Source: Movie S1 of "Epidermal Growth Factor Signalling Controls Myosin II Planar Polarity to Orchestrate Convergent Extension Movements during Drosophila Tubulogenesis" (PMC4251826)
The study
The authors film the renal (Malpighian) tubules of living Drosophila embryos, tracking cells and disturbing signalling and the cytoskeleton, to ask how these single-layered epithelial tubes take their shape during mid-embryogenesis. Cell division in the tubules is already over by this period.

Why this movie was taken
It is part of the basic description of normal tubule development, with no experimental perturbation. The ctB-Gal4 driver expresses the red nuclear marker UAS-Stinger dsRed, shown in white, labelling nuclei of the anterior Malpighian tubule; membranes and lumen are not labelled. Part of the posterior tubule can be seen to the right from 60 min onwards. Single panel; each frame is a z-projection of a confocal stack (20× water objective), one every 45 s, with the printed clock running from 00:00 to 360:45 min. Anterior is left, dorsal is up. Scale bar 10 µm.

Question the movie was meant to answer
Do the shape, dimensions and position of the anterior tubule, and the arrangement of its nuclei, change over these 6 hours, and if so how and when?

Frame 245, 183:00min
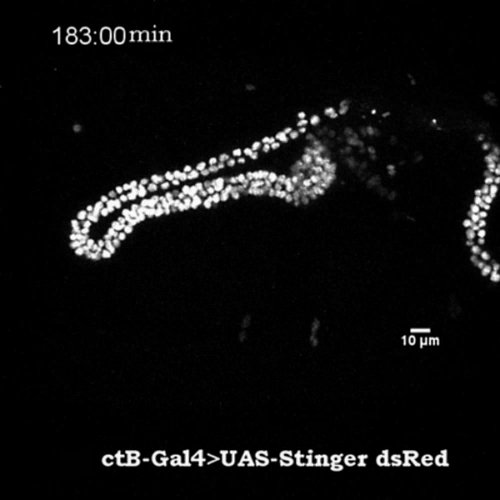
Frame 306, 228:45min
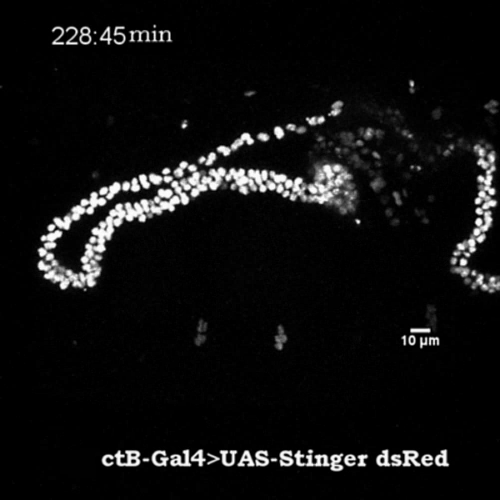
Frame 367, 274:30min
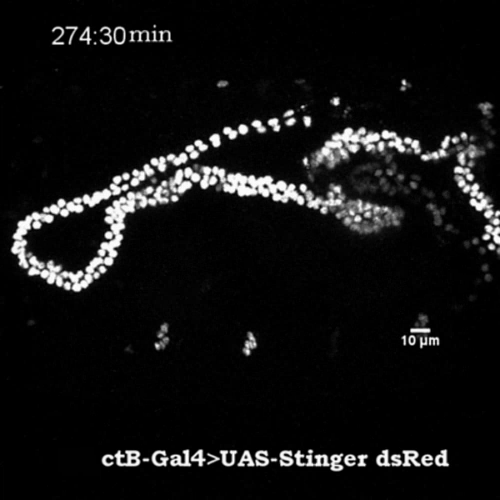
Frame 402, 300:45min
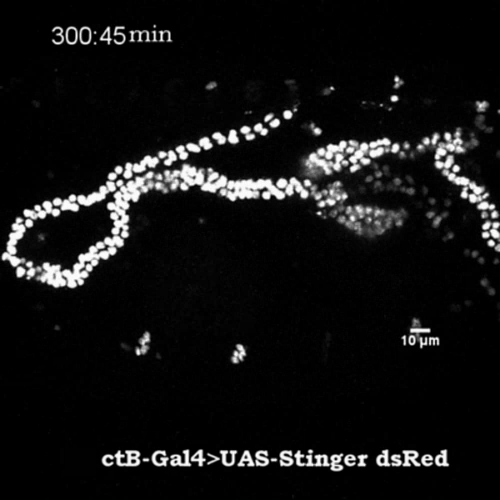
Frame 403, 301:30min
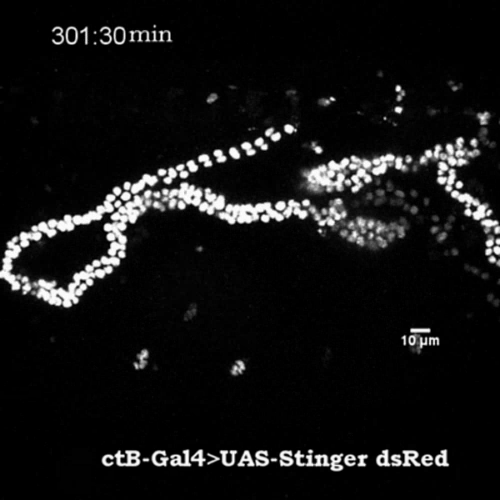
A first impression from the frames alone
The distal end's stop-and-go may be the tissue's stop-and-go: a dorsal landmark pauses and restarts with it. Seen in frames: one labelled nucleus dorsal to the arm hardly moves from about 196 to 229 min, then moves forward by roughly 12 µm between about 237 and 274 min. The distal end pauses and restarts at about the same times and by a similar distance. Other dorsal nuclei moved by different amounts (Note 6), so the match is not universal. Established knowledge: tip cells grip alary muscles in turn. Inference: this may be one continuous grip on a moving dorsal tissue, with no release at about 233 min. After about 275 min the end moves farther than this landmark, so a release then is more plausible. This weakens my Note 6 reading.

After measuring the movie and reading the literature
Tubule end slips past neighbouring tissue
In one fly embryo the far end of a growing kidney tubule pauses for about 40 minutes and then moves forward about 9 µm while the labelled tissue around it moves only about 1 to 2 µm, so that tissue does not simply carry it.

The test that would settle this, the tip cell filmed against labelled alary muscles, cannot be run: this movie shows nuclei only. It is also one embryo with one pause and restart.

The anterior renal tubule of the fly embryo grows as a loop. Its kink leads, and its far end is held back by a tip cell that grips segmental alary muscles in turn. The first reader saw the far end pause and restart with a dorsal nucleus, and proposed one unbroken grip on dorsal tissue that itself stops and starts.

The pause is real. The last bright nucleus of the dorsal arm stays within about 1 µm from 194 to 235 min, then moves about 9 µm in 12 min. A ventral mark moves steadily meanwhile, with no duplicated frames or early jumps.

The coupling fails. The dorsal nucleus is about 40 µm ahead of the end and is not still: it drifts back about 4 µm, then forward 3.3 µm while the end moves 0.6 µm. Its fastest movement comes about 10 min after the end's. During the restart the end moves 8.8 µm and the tissue interpolated beside it 0.9-1.4 µm. An earlier forward step of the end is also unmatched, so 2 of 2 steps are not shared.

Two results limit this. Fitted onsets of the slower marks shift with the fitting window, so their exact order is uncertain. And from 247 to 258 min the end moves with the tissue, 3.6 against 3.7 µm.

Holding and forward recoil of the tip cell are known. Live imaging reports about 30 min of attachment and about 25 min to change muscles (PMC3898071). I infer a similar release here at about 60%. A change of partner is not seen, and 9 µm is much less than a segment.

The visible end is probably not the tip cell. The authors' reconstruction places that cell beyond the last arm nucleus and loses it at about 135 min; their Figure 2 shows it protruding. A new nucleus appears behind the end at 243 min and becomes terminal. Distal cells rearranging behind a tip cell still attached therefore remains a serious rival, about 25%.

What survives is modest. After 254 min, 6 of 6 dorsal marks move forward in a graded way, about 10 µm beside the end, while the terminal nucleus moves 20 µm. Tissue drift might supply up to half of that. The source paper plots tubule length and not the end's motion. None of three other movies opened tests it.

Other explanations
1. Visible distal nuclei slide or rearrange behind an unseen tip cell that keeps its grip: about 25%. FOR: the last two nuclei change order at frames 302-325 and B is at x 330-334 over frames 330-340, behind the already advanced T. The protruding tip cell makes this plausible. AGAINST: B itself moves forward from 343 to 334 px in frames 325-330 and then more than the tissue in 4 of 4 windows. B's identity is unknown, so this does not exclude the rival.

2. First reader's: one continuous grip on dorsal tissue that stops and starts: about 10%. FOR: similar totals over 312-345; T moves with the tissue in 330-345. AGAINST: 2 of 2 T steps unmatched by D1, and -8.8 µm against about -1 µm of local tissue. It survives only if the gripped muscle moves independently of all labelled marks.

3. Drift, roll or projection: about 2%. V1 moves steadily through the pause. Depth is not recoverable from a projection.

The remaining few per cent: other causes.

D1's nature: from frame 340 to 400 it fits a graded displacement with five other dorsal marks (6 marks, r = 0.98), so probably body wall then. Before about frame 285 it moves backward while D2 and R do not, so a wandering cell is not excluded.

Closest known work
PMC3898071 (opened, passages read) is the nearest: anterior tip cells bind alary muscles at A5/A6, A4/A5, then A3/A4, stay about 30 min, detach and rebind in about 25 min, with the muscle deformed before release and the tip recoiling forward. SAME: pause and forward move of the distal end, similar timing. DIFFERS: muscle and tip cell were imaged there; here only nuclei, compared with dorsal marks. LEFT AS NEW: only the numerical comparison with dorsal marks, in one embryo.
PMC10822924 (alary muscle review): seen in search, not opened.
PMC4251826 (source, opened): mentions the tether only.

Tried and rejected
- Net displacement match of D1 and the end: rejected once time courses and the nearer mark D3 were tracked.
- One 'end' nucleus to frame 367: rejected, the terminal nucleus changes at frames 325-340.
- Onset order from hinge fits as the main argument: downgraded, since D1 and D2 hinges shift with the fitting window.
- Velocity correlation of T and D1: 0.05 (205-340) and 0.18 (255-340) at zero lag; best with D1 about 11 min later, but one event and autocorrelated; the 262-315 window was unstable. Not used as evidence.
- The interpolation for 330-345 that failed in a check was rerun in a check and came out against continued slip.

